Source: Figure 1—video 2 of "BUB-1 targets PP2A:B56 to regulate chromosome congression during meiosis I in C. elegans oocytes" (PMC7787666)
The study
The authors dissect fertilised oocytes from C. elegans and film female meiosis I live on a spinning-disk confocal microscope, to test what PP2A and its subunits do there. In this meiosis, six pairs of homologous chromosomes (bivalents) are handled by a spindle without centrosomes.

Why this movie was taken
It compares a wild-type oocyte (top row) with a let-92(RNAi) oocyte (bottom row), in which the only PP2A catalytic subunit is depleted. GFP::ASPM-1 is a spindle pole protein; mCherry::histone marks the chromosomes. Columns from left to right: GFP::ASPM-1 alone (grey), mCherry::histone alone (grey), and merge (ASPM-1 green, histone magenta). Frames are maximum-intensity projections, registered; the first frame also prints intensity scaling, image size and filtering (Gaussian blur 0.8, despeckled). The printed clock runs from -140 to 360 s; zero is metaphase I, defined as the frame before chromosome separation is detected. The frame interval is not stated. Scale bar 10 µm.

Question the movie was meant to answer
How are ASPM-1 and the chromosomes arranged over time in meiosis I, and does this differ between wild-type and let-92(RNAi) oocytes?

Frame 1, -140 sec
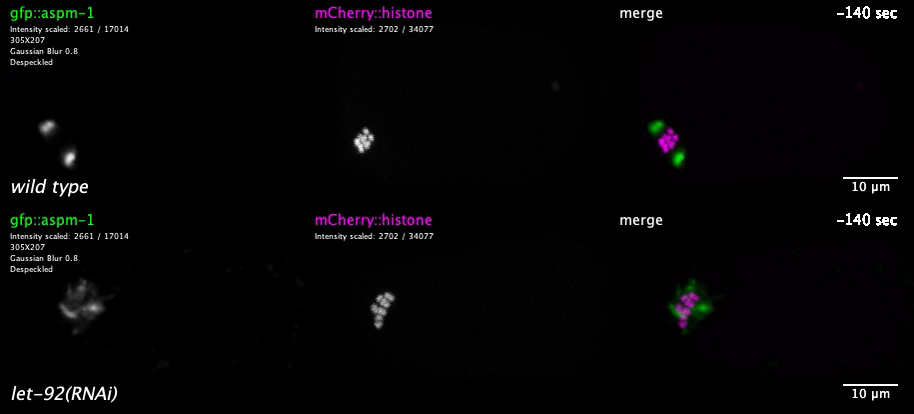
The fertilised *C. elegans* oocyte is preparing to separate its homologues in meiosis I, using a spindle built without centrosomes. In this system, microtubules assemble around six bivalents, and motors and minus-end proteins such as ASPM-1 gather them into two poles. The bivalents then align between the poles, and anaphase sends one set of homologues toward the cortex for the first polar body. Kinases drive this assembly, and phosphatases must counter them at particular sites. Depleting LET-92, the only PP2A catalytic subunit, tests which steps need that opposing activity.

At -140 s, the wild-type oocyte has already become bipolar: ASPM-1 is concentrated in two compact poles about 7 µm apart, with the bivalents grouped between them but not yet in a tidy metaphase plate. The let-92(RNAi) oocyte has condensed chromosomes and recruits ASPM-1 around them, so PP2A depletion has not abolished that recruitment. There, however, ASPM-1 lies in dimmer patches and fibre-like projections, with a few brighter spots but no clear opposed pair of poles, and the chromosomes form an irregular, elongated group. ASPM-1 probably decorates poorly organised microtubules, which are themselves unlabelled. One frame cannot tell delayed pole focusing from failed focusing; the following minutes should.

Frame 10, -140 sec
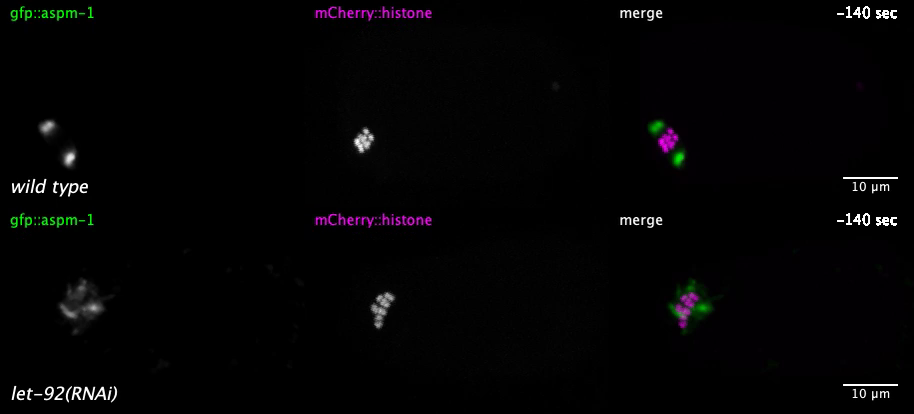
Neither oocyte has moved on: the clock still reads -140 s, and both ASPM-1 and the chromosomes are arranged as before, so this is the same moment and says nothing yet about whether the let-92(RNAi) spindle is slow to focus its poles or unable to.

The wild-type spindle holds most of its ASPM-1 at the two poles, with the signal fading sharply toward the bivalents. This need not mean that most microtubule minus ends sit there: electron tomography of worm metaphase spindles finds putative minus ends spread throughout, with no marked preference for the poles (PMC8225387). ASPM-1 therefore reports where pole material gathers. In the PP2A-depleted oocyte it remains spread around and among the chromosomes. Both oocytes share one intensity scaling, and the summed ASPM-1 signal in the depleted oocyte is at least as high as in wild type. Its dimmer peaks therefore reflect less concentration into poles rather than less ASPM-1 on the spindle.

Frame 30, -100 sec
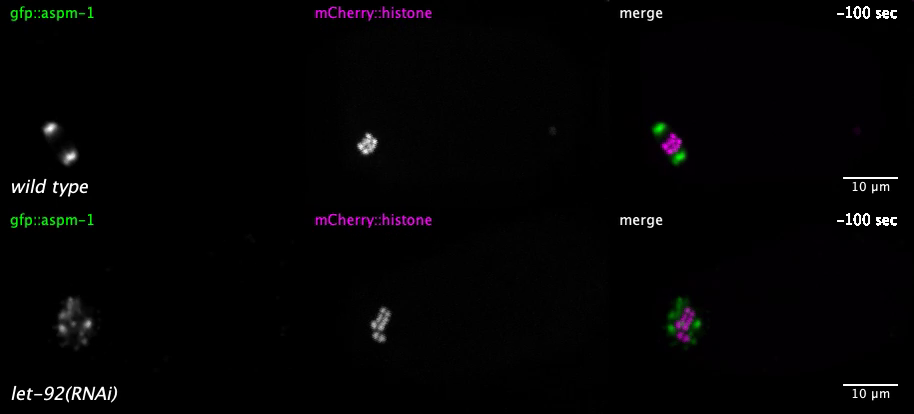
The wild-type oocyte keeps its bipolar spindle while drawing it slightly shorter: the ASPM-1 poles move from about 7 to 6–6.5 µm apart, and the bivalents pack more tightly between them. Worm meiotic spindles are known to shorten before anaphase, and this small change may be its start.

The PP2A-depleted oocyte can remodel its ASPM-1, but does not settle on two poles. By -120 s most of the fibre-like projections have drawn in, leaving a few foci, including two on opposite sides of the chromosomes. By -100 s ASPM-1 is again divided among many small foci ringing them. Local clustering of minus ends therefore probably still works, while merging clusters into stable poles does not, or is slow.

Its chromosomes are less disordered, however: most now form a narrow double row, with one group offset at the end. Two-lobed bivalents lying side by side would look like this, suggesting partial alignment without focused poles.

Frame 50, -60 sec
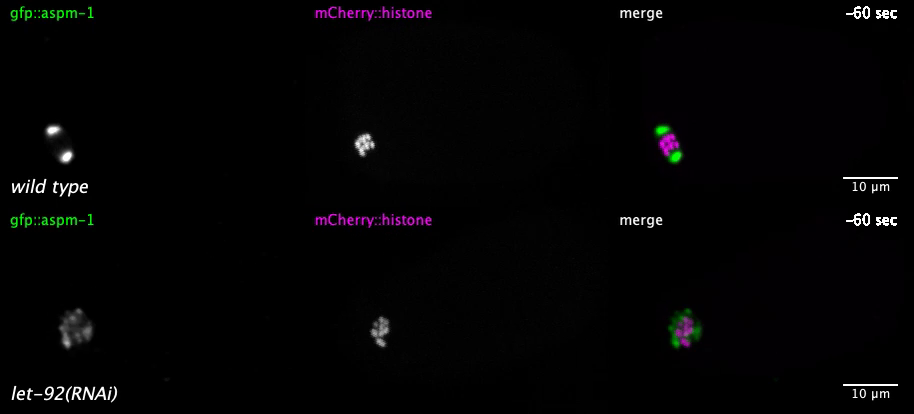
The wild-type spindle is compacting and strengthening its poles as metaphase approaches. The ASPM-1 poles draw in from about 6.4 to 5.5 µm apart and brighten, closing the gaps between each pole and the bivalents, so the shortening suspected earlier is continuing. Denser packing alone does not explain the brightening: the summed ASPM-1 signal rises by about a fifth while histone rises by less than a tenth, so the poles are probably also recruiting ASPM-1. The bivalents stay together between the poles, with no sign of homologue separation.

The PP2A-depleted oocyte moves no closer to bipolarity. By -80 s its brighter opposed foci have dissolved into a diffuse network, and by -60 s ASPM-1 forms a more compact, patchy shell around the chromosomes. Its foci therefore seem to form without lasting, pointing to poor pole stability as well as incomplete merging. The double row of chromosomes also breaks up into a shorter, irregular cluster, so the partial alignment noted before was transient, or partly a product of viewing angle in the projection.

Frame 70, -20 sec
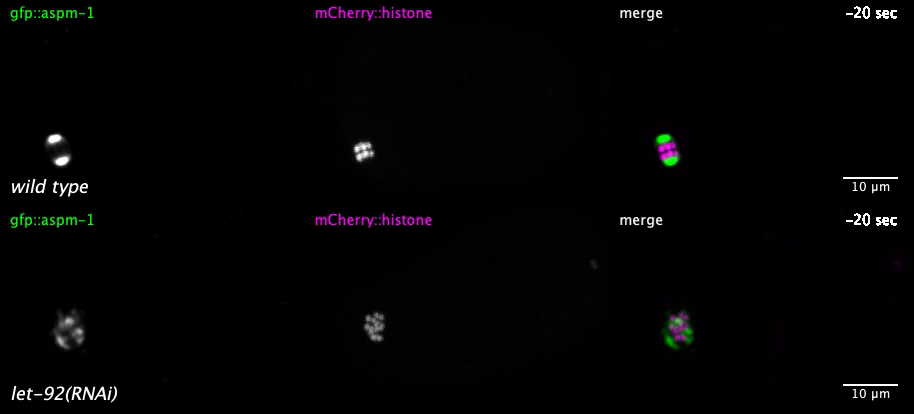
The wild-type oocyte has now formed its metaphase plate: between -40 and -20 s the bivalents go from a loose group to two short rows across the spindle, one facing each pole. These rows are probably the two halves of aligned bivalents, so each homologue is oriented toward its own pole but not yet pulled away. Shortening speeds up over the same interval, with the poles drawing in from about 5.5 to 5 and then about 4.3 µm apart, while ASPM-1 broadens into caps close against the chromosomes.

The PP2A-depleted oocyte achieves neither step. Its ASPM-1 goes from a patchy network with short projections at -40 s to a few larger, brighter clumps by -20 s, again suggesting that local clustering survives. These clumps lie beside and over the chromosomes rather than at two opposed ends, though the projection cannot separate overlap from contact. Without a stable axis, the chromosomes remain an irregular cluster and form no plate.

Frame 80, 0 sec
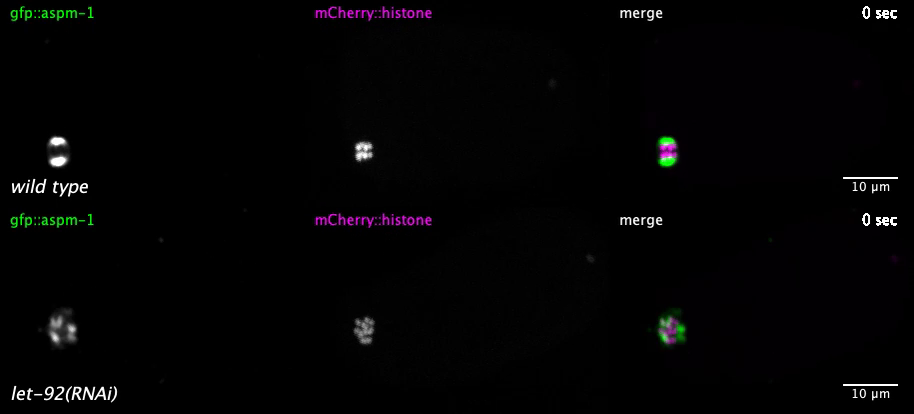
The wild-type oocyte reaches metaphase I with its homologues aligned but still together. The ASPM-1 poles draw in from about 4.2 to 3.7 µm apart, spreading into broad caps that now overlap the outer edges of the chromosomes in projection. The two rows of bivalent halves have not moved apart, so shortening comes from poles approaching chromosomes, not from homologue movement. The spindle axis also turns by roughly 15-20°. Worm spindles are known to rotate to stand end-on to the cortex around anaphase onset, typically by dynein at the poles, but the cortex is too faint here to confirm that this turn is part of it.

The PP2A-depleted oocyte reaches the same clock time without a spindle axis or plate. Its ASPM-1 clumps rearrange again, now flanking the chromosomes on two sides but remaining fragmented and partly overlapping them, with a dim haze beyond one end. The chromosome cluster becomes slightly more compact, without forming two rows. Because 0 s is defined by impending separation, the next frames will show whether these chromosomes can separate without bipolarity.

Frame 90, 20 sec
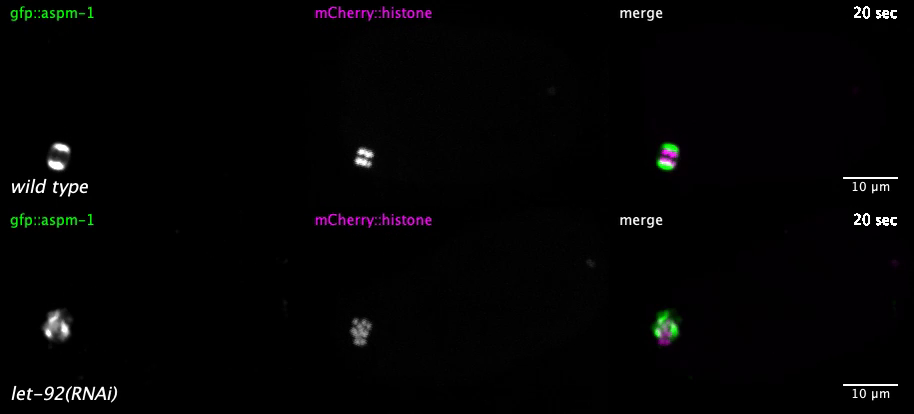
The wild-type oocyte enters anaphase I: its homologues begin to part, and a clear gap opens between the two rows where bivalent halves had nearly touched. Separation is still slight, with row centres going from about 1.6 to 1.7 µm apart, while the ASPM-1 poles close from about 3.6 to 3.3 µm. The homologues therefore approach the poles mainly because the poles come to them, and one row already overlaps its ASPM-1 cap. Separase cleavage of the cohesin holding homologues together probably triggers this release, though neither is labelled. The spindle axis tilts by a further 15-20°, and faint ASPM-1 along its sides still links the poles.

The PP2A-depleted oocyte shows no comparable separation, but its ASPM-1 changes abruptly. The total ASPM-1 signal rises by at least a third in these 20 s while histone barely changes, and it draws inward into brighter, elongated clumps flanking one part of the chromosome cluster, leaving the other end nearly bare. ASPM-1 recruitment and compaction, both part of the wild-type spindle's approach to anaphase, therefore seem able to proceed without two opposed poles. This is too early to call segregation failed rather than delayed.

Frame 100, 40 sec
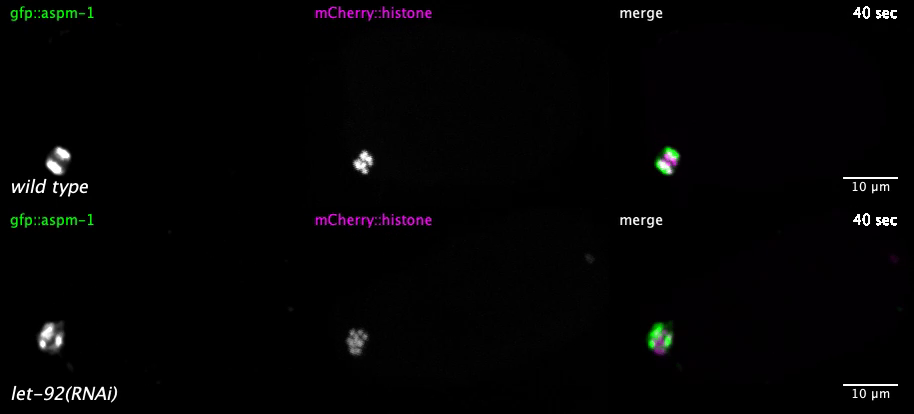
The wild-type oocyte continues early anaphase mainly by turning and compacting its spindle. The axis swings a further 15° in the same direction, bringing the total since metaphase to just over 30°, as expected if dynein is still pulling at the poles. The ASPM-1 caps, now thick plates, close from about 3.3 to 2.9 µm apart, so the poles are still shortening the spindle. The homologues part very little: the row centres go only from about 1.7 to 1.8 µm, and the gap between them is less clean than at 20 s, probably because the turned spindle makes chromosomes overlap in projection.

The PP2A-depleted oocyte still shows no segregation. ASPM-1 loses much of its surrounding haze and condenses into about three bright clumps around a darker centre, two on one side of the chromosomes and one opposite. This is the strongest clustering so far, yet it still does not resolve into two poles. The chromosomes remain one group of separate bodies, while the whole assembly shifts about 2.3 µm within the oocyte, possibly by cytoplasmic flow.

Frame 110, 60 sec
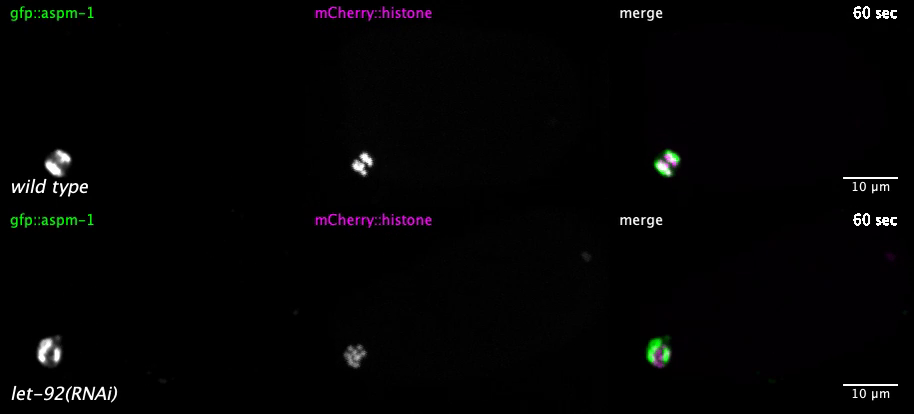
The wild-type oocyte is now clearly segregating its homologues. A clean gap lies between the two chromosome rows, whose centres are roughly 2 µm apart, which supports overlap as the reason the gap looked blurred at 40 s. The ASPM-1 plates close only slightly further, to about 2.7 µm apart, while the axis turns another 8-10°. Shortening has therefore nearly stopped, and the homologues now part by moving into the poles, where both sets overlap ASPM-1. The outward drive is not visible, but in worm oocytes it is debated between pulling toward the poles and pushing from microtubules between the chromosomes (PMC5684144).

The PP2A-depleted oocyte merges its ASPM-1 further: the two clumps on one side become a long crescent facing an elongated clump opposite, nearly enclosing the chromosomes. This is its closest approach to two-sided organisation, so clump merging is probably slow rather than absent. Yet the chromosomes remain one compact cluster without rows or a gap, so the two sides show no sign of working as segregating poles.

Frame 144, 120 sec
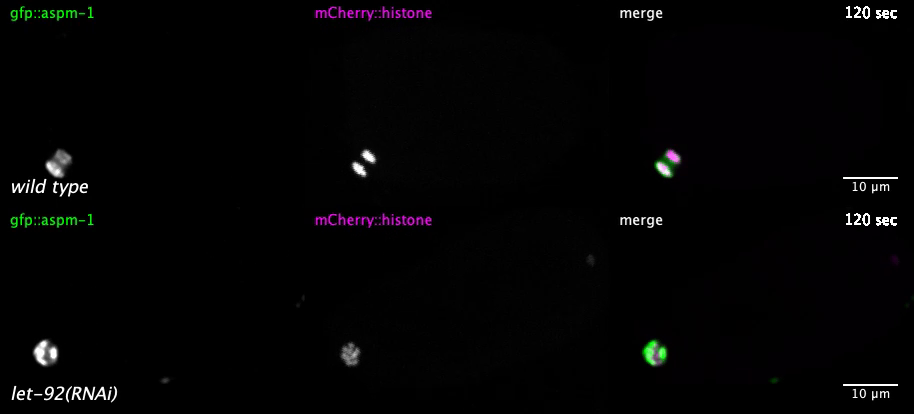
The wild-type oocyte begins dismantling its poles, one before the other, while its homologues keep separating. The chromosome rows consolidate into two compact bars whose centres go from about 2 to 2.9 µm apart, and axis rotation has nearly stopped. ASPM-1 dims first at the pole facing the oocyte interior, starting by 80 s and losing about 40% of its side's signal by 120 s, while the pole nearer the cortex loses only about a tenth. Bleaching cannot explain so unequal a loss, nor does ASPM-1 fade in the other oocyte. Probably ASPM-1 is released as polar microtubules disassemble. The bars are now as far apart as the poles were, so the homologues have used up the room between plate and poles; earlier work places the switch from anaphase A to B near 2.5 µm (PMC5684144). Any further movement fits pushing by microtubules between the homologues, which are unlabelled.

The PP2A-depleted oocyte keeps its ASPM-1 bright and draws in the last small projection, rounding into a clumpy ball. The crescent and the clump opposite it persist, so the two-sided arrangement lasts but does not mature into poles. Its chromosomes stay in a rosette-like cluster of separate bodies, so it shows neither segregation nor pole disassembly two minutes after the aligned time.

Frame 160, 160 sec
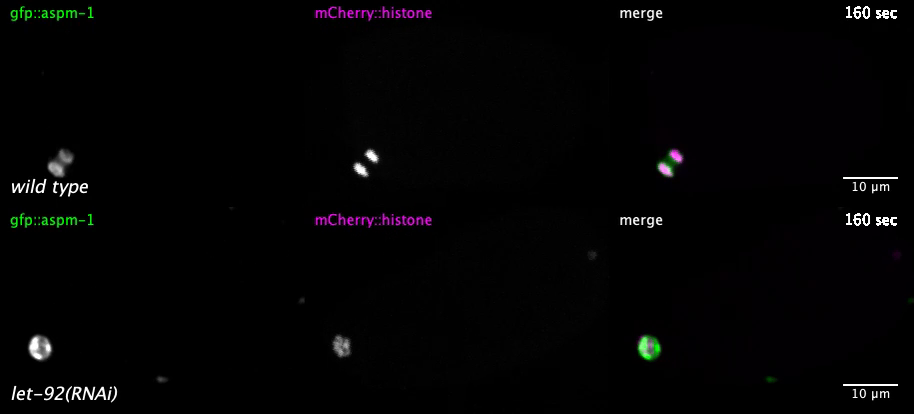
The wild-type oocyte is in later anaphase, still shedding ASPM-1 from its poles while its homologues part more slowly. The two chromosome bars stay compact, and their centres go only from about 2.9 to 3.2 µm apart. The pole nearer the cortex does most of its fading now, losing nearly a third of its side's ASPM-1, while the interior side, already dimmer, declines further. The two ends are thus becoming more alike, though the cortical one is still the brighter, and fainter signal links them across the narrowed middle. That remainder probably lies on microtubules between the homologues, the population proposed to push them apart.

The PP2A-depleted oocyte keeps nearly all its ASPM-1 but redistributes it: the long crescent begins to divide, leaving broad bright patches joined by a thinner rim that encloses the chromosomes. Two-sided organisation is thus giving way to a patchy shell rather than to two poles. Its chromosomes remain one cluster of distinct bodies inside it, without rows or a gap. The whole assembly drifts about 1.7 µm, without segregation.

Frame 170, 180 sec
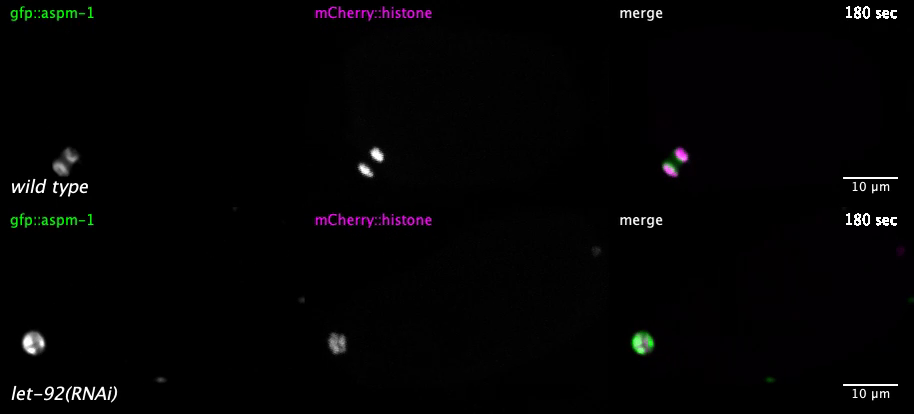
The wild-type oocyte continues late anaphase, with its homologues still separating: the two compact chromosome bars move about 0.3 µm further apart, to roughly 3.5 µm. ASPM-1 keeps fading, most strongly on the cortical side, which loses about a quarter of its signal while the interior side barely changes. What remains lies mainly along the inner edges of the chromosomes and across the gap between them. This shift strengthens the idea that polar microtubules are being lost while ASPM-1 persists on microtubules between the homologues, where elongation or sliding could push the sets apart.

The PP2A-depleted oocyte still holds bright ASPM-1 around unseparated chromosomes, in much the same patchy shell. Three broad patches now stand out from the rim, with darker gaps where the chromosomes show through, so the crescent seen earlier has finished dividing. The assembly drifts another 1.5 µm or so, and turning during that drift could contribute to the pattern. ASPM-1 neither forms opposed poles nor disperses.

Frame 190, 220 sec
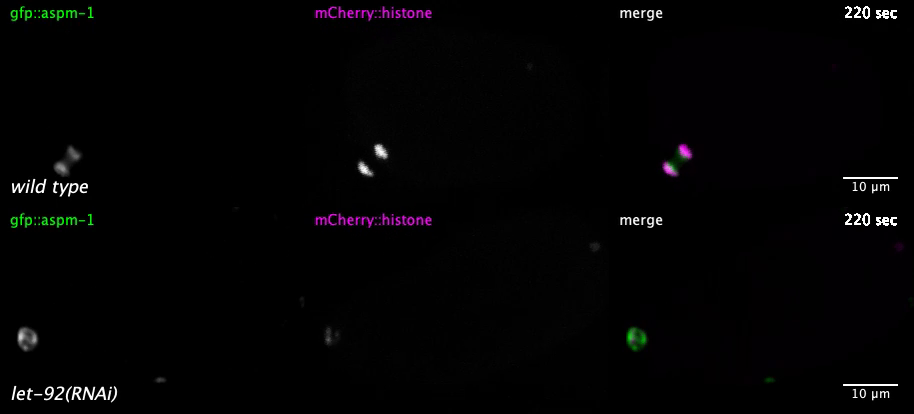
The wild-type oocyte speeds up its late anaphase: its two compact homologue sets move from about 3.5 to 4.4 µm apart, at roughly 1.3 µm per minute, faster than in the previous 20 s. ASPM-1 is now almost gone from their outer, poleward faces, and what remains lines their inner sides and a thinning bridge between them. Faster separation with so little polar ASPM-1 favours a force generated between the homologues, although the microtubules are unlabelled. It also fits work in which removing or disrupting the poles let chromosomes separate as well or faster, so that poles act as brakes (PMC5684144).

The PP2A-depleted oocyte keeps the same three ASPM-1 patches on its shell at 200 s, with unsegregated chromosomes inside that now open into a curved, horseshoe-like group. By 220 s ASPM-1 dims, and the histone signal drops even more, leaving only a few faint chromosome bodies. Because both markers fade together as the assembly drifts another 1.2 µm or so, it is probably leaving the imaged depth. This should not be read as pole disassembly or chromosome loss; no segregation is visible up to this point.

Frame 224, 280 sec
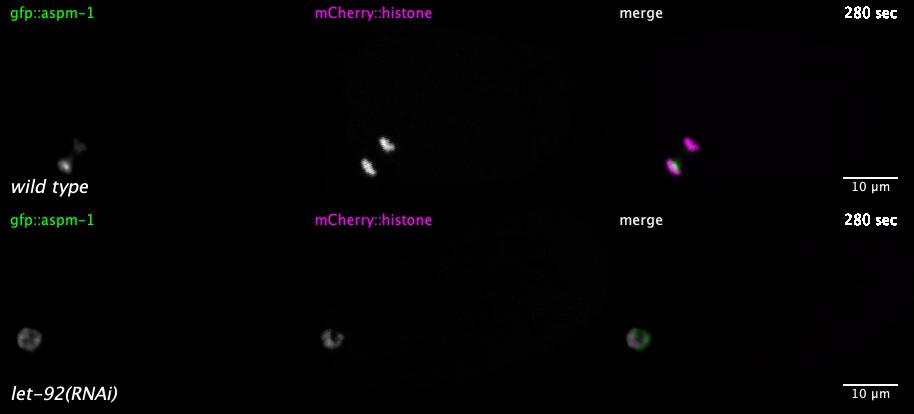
The wild-type oocyte keeps separating its homologues but now decelerates: the sets go from about 4.4 to 5.2 µm apart by 260 s, then gain less than 0.1 µm in the next 20 s, while each set stays compact. ASPM-1 is lost unequally. The interior side loses about three quarters of its remaining signal, and the bridge thins, but the other side keeps almost all of its ASPM-1 as a bright spot on the inner face of its chromosomes. That set lies nearer the oocyte edge, so it is probably the one bound for the polar body. Separation with the outer poles bare again favours force from between the homologues, and the remaining spot may mark minus ends clustered there.

The PP2A-depleted oocyte regains its histone signal by 240 s, so the fade at 220 s was probably a loss of imaged depth, not of chromosomes. Its chromosomes form an open, horseshoe-like ring inside the ASPM-1 shell, still without two sets. Between 240 and 280 s ASPM-1 falls by about half and histone by about 40%. Most of this dimming could therefore be optical or bleaching, with any ASPM-1 release modest.

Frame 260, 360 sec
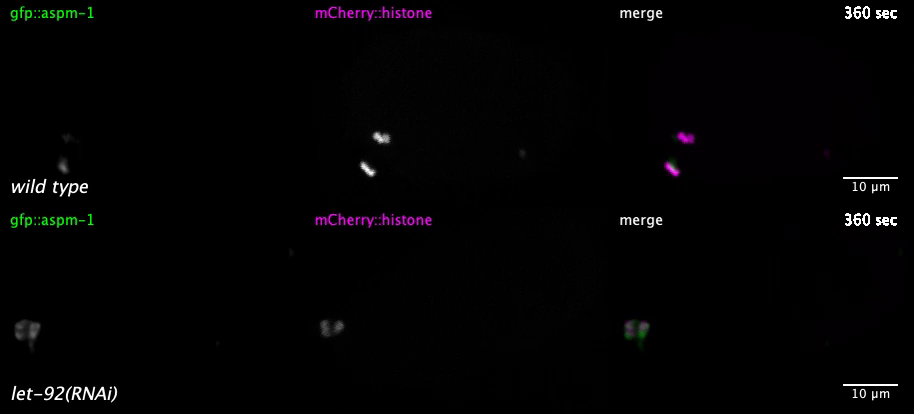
The wild-type oocyte is bringing anaphase I segregation to a close. After the pause, its two compact homologue sets resume moving, from about 5.3 to 6.3 µm apart, with most of the gain by 320 s, then stop while their axis turns about 15° in all. ASPM-1 is barely detectable at the inner set and across the bridge, and the remaining patch on the other set's inner face loses about half its signal. The microtubules between the homologues are therefore probably disassembling as their push ends. Polar body extrusion itself is not visible.

The PP2A-depleted oocyte keeps remodelling ASPM-1 without building poles. Its shell stays dim, at about a quarter of its peak signal, and a thin projection grows out from one side at 340 s. The chromosomes still form one horseshoe, joined at its base, until 340 s; at 360 s they appear as two clusters about 2.5 µm apart, each embedded in ASPM-1. This could be late, poorly organised separation, but the open ring turning in projection would look similar. ASPM-1 has fallen further from its peak than histone has, so some release is likely, but both have dimmed strongly and depth or bleaching probably accounts for much of it.

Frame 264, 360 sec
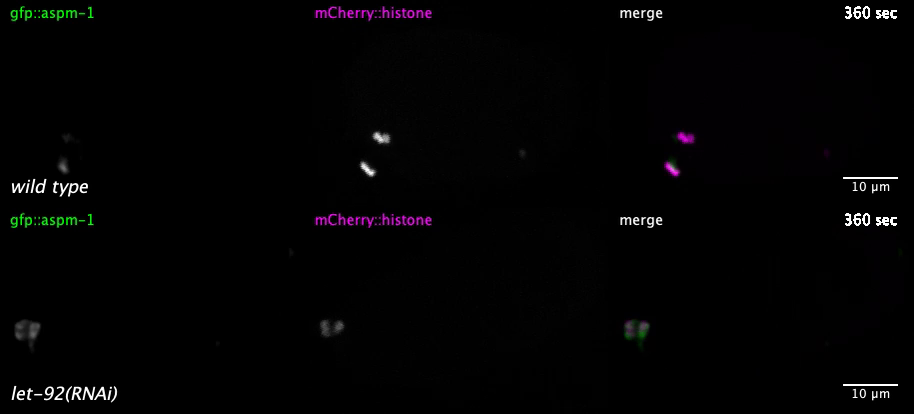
Neither oocyte changes: the clock still reads 360 s and both ASPM-1 and the chromosomes are arranged as before, so this is the same moment held at the end of the recording, not evidence that either system has stalled.

The wild-type oocyte therefore ends with two compact homologue sets about 6.3 µm apart and little ASPM-1 left, having formed, shortened and largely dismantled a bipolar spindle. The PP2A-depleted oocyte ends with dim ASPM-1 still around its chromosomes, having recruited, compacted and clustered it without building two lasting poles. In this pair, PP2A thus appears to be needed for stable pole organisation and chromosome alignment rather than for ASPM-1 recruitment. Whether the two late chromosome clusters are separating or are a ring seen edge-on remains open, and one oocyte per condition cannot show how consistent the defect is.

